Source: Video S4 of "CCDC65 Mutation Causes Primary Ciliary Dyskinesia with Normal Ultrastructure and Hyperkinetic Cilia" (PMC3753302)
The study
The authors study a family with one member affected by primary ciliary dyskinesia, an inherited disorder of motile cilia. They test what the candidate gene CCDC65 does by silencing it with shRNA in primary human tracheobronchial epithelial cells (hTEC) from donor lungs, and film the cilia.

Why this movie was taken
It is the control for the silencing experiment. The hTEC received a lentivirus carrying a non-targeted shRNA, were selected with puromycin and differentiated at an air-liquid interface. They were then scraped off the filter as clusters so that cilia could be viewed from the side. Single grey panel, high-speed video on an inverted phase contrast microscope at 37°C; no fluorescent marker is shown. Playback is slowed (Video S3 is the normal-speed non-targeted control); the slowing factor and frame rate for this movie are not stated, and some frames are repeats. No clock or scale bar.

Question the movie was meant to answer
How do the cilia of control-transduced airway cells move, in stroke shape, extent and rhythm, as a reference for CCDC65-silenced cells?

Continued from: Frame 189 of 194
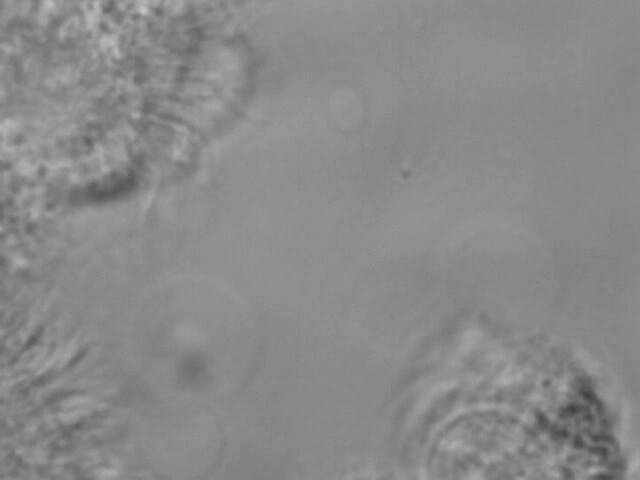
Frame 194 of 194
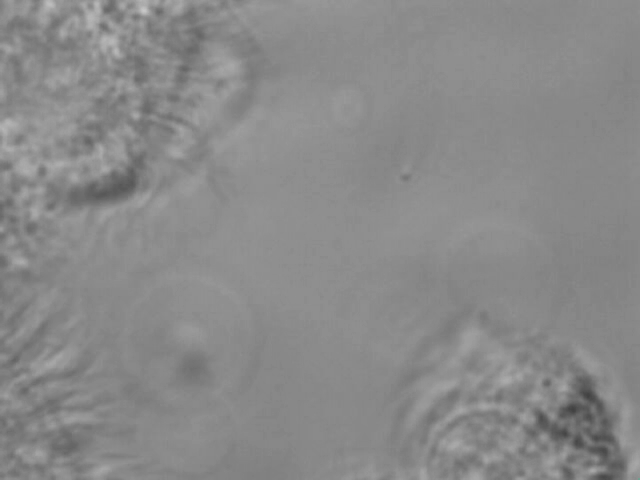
The control cilia at the lower corner of the upper cluster carry their fifth return past vertical and beneath the cell. The short set pointing straight down swings back, mostly within three frames, into several curved shafts under the cell. The fourth return reached this stage about 39 movie frames earlier, so recovery also repeats over five beats. Cilia just above loosen their hooks and extend obliquely, leading again; their dyneins are probably switching toward the next push.

On the lower cells, lower cilia flatten and fan outward while upper ones stay steep. At this point of the previous corner beat the lower shafts were becoming more oblique, so these cells keep shifting phase against the corner. Across the movie they repeat about every 29 frames against its 39, so the two patches beat at different frequencies, with no lasting phase lock.

The control reference is therefore a wide, extended stroke with a folded return, regular within one patch, with neighbours staggered along the margin and a separate patch beating faster. The opposite fringe remains nearly still, and real beat frequency cannot be given.

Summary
Human airway cells sweep fluid with motile cilia. From other work, axonemal dyneins slide microtubule doublets, and nexin links and other structures restrain that sliding into bends that switch sides each beat. The forces themselves are not visible here.

In this control, cilia at the lower corner of the upper cluster swing outward while long and nearly straight, from beneath the cell to slightly beyond straight out, roughly 150° between extremes. They slow into a bend along the margin (frames 59, 93-99, 139, 178), then return with hooked tips and sweep back beneath the cell (frames 72-80, 107-118, 149-157, 189-194). This path repeats about every 39 movie frames (24 distinct images): stroke onsets fall near frames 45, 83, 122 and 160, and the outward posture appears five times. Cilia just above lead the corner group by several frames, and those on the rounded margin curl and uncurl with a similar period. The lower cells beat faster, about every 29 movie frames, in overlapping, less readable patterns. The opposite cluster's edge shows no beating.

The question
The movie answers much of it. Stroke shape and extent are clear for one patch: control cilia reach straight out about 9-10 frames after onset (frames 43-52, 80-90, 120-130, 158-167), bend and pause for about 10, then make a slower, folded return that ends beneath the cell (frames 62-80, 101-118, 140-157). Rhythm is regular there over more than four cycles, while a separate patch keeps its own faster rhythm, so beat frequency varies even within one control field. The normal-speed companion, Video S3, shows the same field with about 6 frames per beat, so this movie spreads each beat over four times as many distinct images. If S3 plays at 25-30 frames per second, the corner beats about 4-5 times per second and the lower cells about 6-7; the playback rate is not stated, so this is only an estimate. Without a scale bar the amplitude has no absolute length. Overlap hides single shafts, and one clip from one preparation cannot give the normal range. It shows nothing directly about CCDC65; that needs matched silenced cells.

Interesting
1. The opposite cluster's edge does not beat while nearby cells do. Its soft bands follow the cell outline, so they may be a defocused edge rather than cilia; immotile, immature or out-of-focus cilia are also possible. The stillness is fairly certain, its cause unknown. Focus through the fringe live, then stain for acetylated tubulin and outer-arm dynein DNAI1.

2. Cilia just above the corner share its period and lead it in each beat (near frames 13, 53, 92, 132 and 172 at the outward extreme), whereas the lower cells beat about 1.3-1.4 times faster and slip through its phase. Coupling may lock neighbours on one margin but not separated cells. I am confident of the two rhythms, moderately sure of the lead because the surface curves, and unsure of the cause. Phase maps from longer recordings, with medium viscosity varied, would test this.

3. A small particle approaches the upper cluster and also oscillates with the corner's period, moving in the stroke's sense during returns and back around stroke onsets (turning points near frames 74, 91, 117, 133, 154 and 173), more strongly later, when it is closer. Ciliary flow is the likely cause of the oscillation; the net approach could still be drift, and the whole preparation lurches slightly around frames 149-157. Track many beads, then repeat with beating blocked by a dynein inhibitor.

